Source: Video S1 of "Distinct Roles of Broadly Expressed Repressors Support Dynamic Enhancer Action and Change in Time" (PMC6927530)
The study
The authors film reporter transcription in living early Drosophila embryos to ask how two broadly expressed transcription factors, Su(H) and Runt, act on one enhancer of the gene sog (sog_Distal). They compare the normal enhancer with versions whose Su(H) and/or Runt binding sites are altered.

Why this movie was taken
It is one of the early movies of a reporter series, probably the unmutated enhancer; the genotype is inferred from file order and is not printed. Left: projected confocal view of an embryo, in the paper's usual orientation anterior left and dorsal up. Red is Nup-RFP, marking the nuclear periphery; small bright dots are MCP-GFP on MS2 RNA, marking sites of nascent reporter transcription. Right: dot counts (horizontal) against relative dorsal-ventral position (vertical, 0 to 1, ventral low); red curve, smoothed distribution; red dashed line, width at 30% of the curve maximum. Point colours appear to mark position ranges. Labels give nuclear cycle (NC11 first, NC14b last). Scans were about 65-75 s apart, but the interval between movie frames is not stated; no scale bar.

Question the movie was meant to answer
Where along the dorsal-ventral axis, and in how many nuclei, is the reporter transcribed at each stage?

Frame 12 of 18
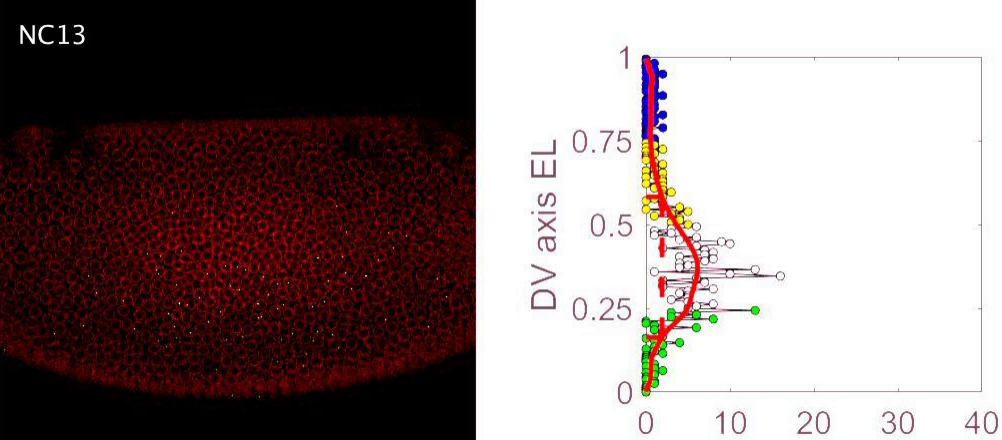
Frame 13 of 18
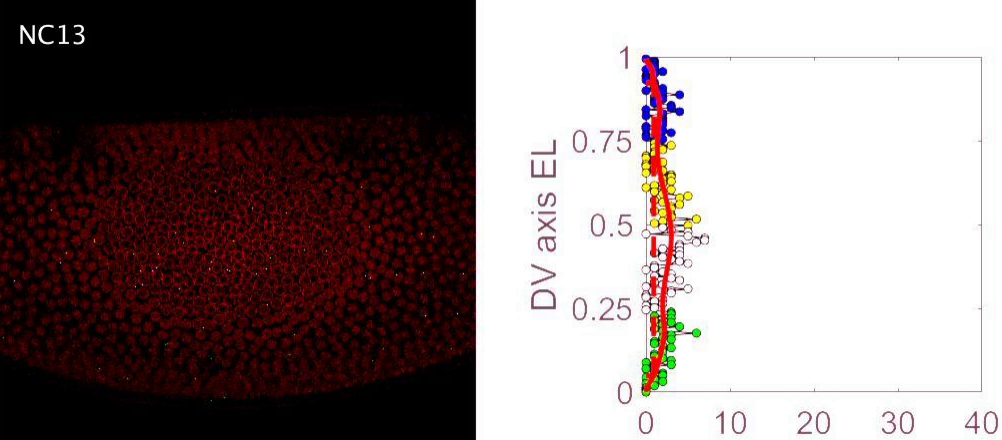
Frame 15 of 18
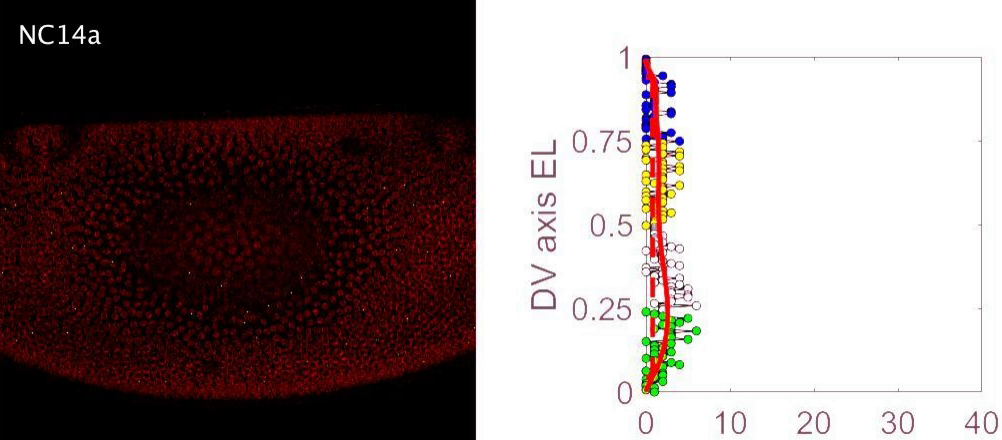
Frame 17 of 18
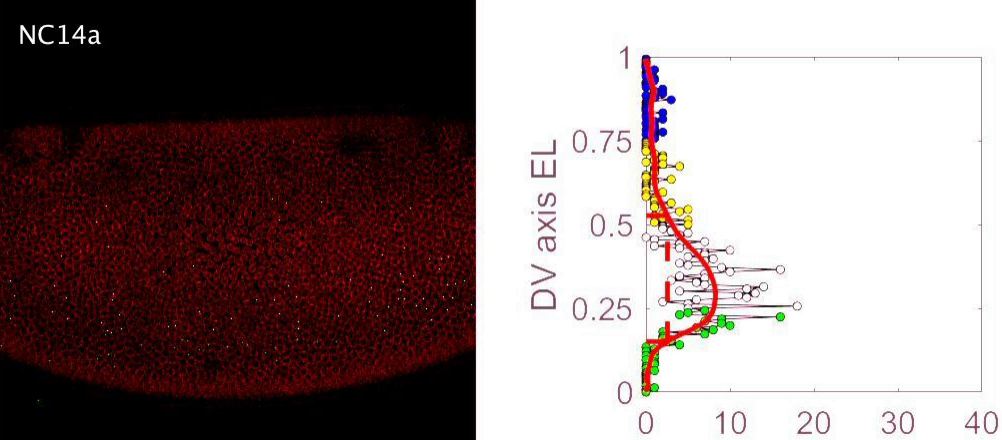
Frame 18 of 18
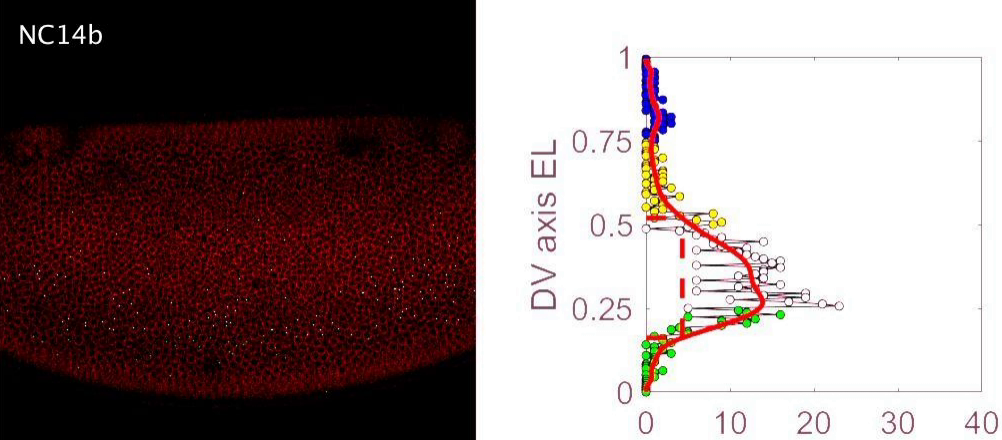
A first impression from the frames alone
NC14 restart leads at the posterior end, although both ends divide early. Seen: in frame 16 the bright MCP-GFP dots are concentrated in rebuilt, rimmed nuclei near the posterior end, while mid-field nuclei are still small daughters. By frame 17 dots extend along the stripe to the anterior. In frame 10 (NC13) dots also look denser in the posterior half. Known: mitotic waves commonly begin near the poles, so time since mitosis should set restart time. Inference: mitotic timing explains why the middle is late, but not why the anterior does not lead as well. Either the posterior left mitosis a little earlier, or an AP-graded input (for example uneven Runt, or anterior or terminal patterning factors) changes restart latency on an enhancer treated as a DV element. Projection tilt or uneven focus could mimic this.

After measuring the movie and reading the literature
Posterior-first restart: one frame, one embryo
In one fly embryo the reporter came back more strongly near the tail end in one movie frame after the last synchronous division, but that embryo already had more active spots there before the division, and no other embryo tested showed a clear repeat.

What is missing comes first. The claim that posterior nuclei restart sooner needs each nucleus timed from its own division, known frame spacing and several wild-type embryos. None is available here, so any cause is inference.

After each division the early fly embryo must restart transcription, and its ends generally divide before the middle. The first reader saw the sog_Distal reporter return first at the posterior end in cycle 14. That is there in frame 16: 7 dots in the anterior third of the field, 3 in the middle and 24 in the posterior (p=0.003), in rebuilt nuclei while the centre still holds small daughters. It is clear in 1 of 4 NC14a frames. Frames 14, 15, 17 and 18 give 3 v 9, 9 v 6, 19 v 30 and 39 v 50, none significant.

The bias is not confined to restart. Before the division, frames 10 and 12 are also posterior-rich (27 v 62, 8 v 20), and the posterior is higher in 9 of 11 frames from 8 to 18.

The mitotic front is a closed ring centred slightly anterior of the field centre, so the posterior edge is ahead by perhaps 0.2-0.4 of a movie frame (read by eye). The anterior third reaches 19 dots one frame after the posterior had 24, so a lag of at most one frame fits the totals. But positions matched to the front still give 8 v 22 in frame 16 (p=0.016), and the outer zone keeps an excess in frame 17 (10 v 23) although the total is even (23 v 29). Timing was not shown to be enough.

Other embryos give no clear repeat in 2 testable cycle-14 restarts. Supplement-5 goes the other way (18 v 9); supplement-3 shows a weak trend (4 v 9), then 45 v 39. Supplement-4 cannot be tested in cycle 14; in cycle 13 it is 48 v 40, then posterior-rich (21 v 41, 38 v 60), then 47 v 39. Supplement-6 skips the restart. The first three are probably mutant reporters, so they do not exclude a wild-type effect.

The source paper ignores AP coordinates, and Figs 2-4 show no AP timing; images of Figs S2-S3 were not viewed. The nearest paper opened already reports variable post-mitotic reactivation of sog reporters. I favour a small timing difference plus chance firing (about 45%), with a standing posterior excess in this embryo or field next (about 25%). An AP input to the enhancer is possible but weakly supported (about 8-10%).

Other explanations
(1) A standing posterior excess in this embryo or field (embryo placement, tilt, flattening, or how much of the domain is in view), not a restart effect, about 25%. For: posterior is higher in 9 of 11 frames, including NC13. Against: the ratio is largest at frame 16 and modest by frame 18; dot brightness is even. Tilt was not measured. (2) Chance clustering of few dots, about 12%. For: 31 dots at both ends, frame chosen afterwards. Against: p=0.003 and the NC13 bias. (3) Stack acquisition, about 8%. For: each projection merges 26-30 planes over 65-75 s; fronts are closed rings here and in supplements 4 and 5. Against: the ring moves over several frames. Plane order is unknown, so untested. (4) AP-graded input to the enhancer, about 10%. For: residual after front matching, NC13 bias, supplement-4 NC13 frames 13-14. Against: reversed in supplement-5 frame 6, no clear repeat in supplement-3. The other early movies are probably mutant reporters by file order, so they do not exclude an effect needing the Runt or Su(H) sites.

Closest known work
Nearest: PMC13120686 (opened, passages): nuclei of sog and snail reporters, including sog lacking its proximal enhancer, reactivate at different, stochastic times after mitosis, depending on cis-regulatory code. Same: variable post-mitotic lag of sog transcription. Left as new: only a possible posterior bias of that lag, seen in one frame of one embryo. PMC3813724 (opened, passages): mitotic wavefronts move in from near both poles; speeds vary between embryos. Same: ends ahead of the middle. Differs: no transcription. PMC11545809 (opened, passages): post-division initiation of sogD with and without Su(H) sites in a 40 um window, so no anterior-posterior end comparison. PMC12610212 (opened, passages): predicts sogD active nuclei along AP and DV; no posterior-first restart in the passages found. PMC7417190 (opened, passages): Opa acts on sog_Distal from mid-nc14, later than this restart. PMC8897465 (not opened; abstract): mitotic bookmarking.

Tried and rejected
Dim anterior detection as main cause: unlikely, since anterior dots are as bright in frame 16; weak dots below threshold are not excluded. Mitotic front offset as the whole cause: not upheld, 8 v 22 remains. Posterior lead as a general rule: not upheld, 0 of 2 testable NC14 restarts. A purely restart-specific effect: weakened by the NC13 bias. Late Opa input: wrong stage. Tracking was not attempted: nuclei are a few pixels wide and frame spacing is unknown. Frames with no detected dots and blank plots in other3 and other4 were not taken as silence.

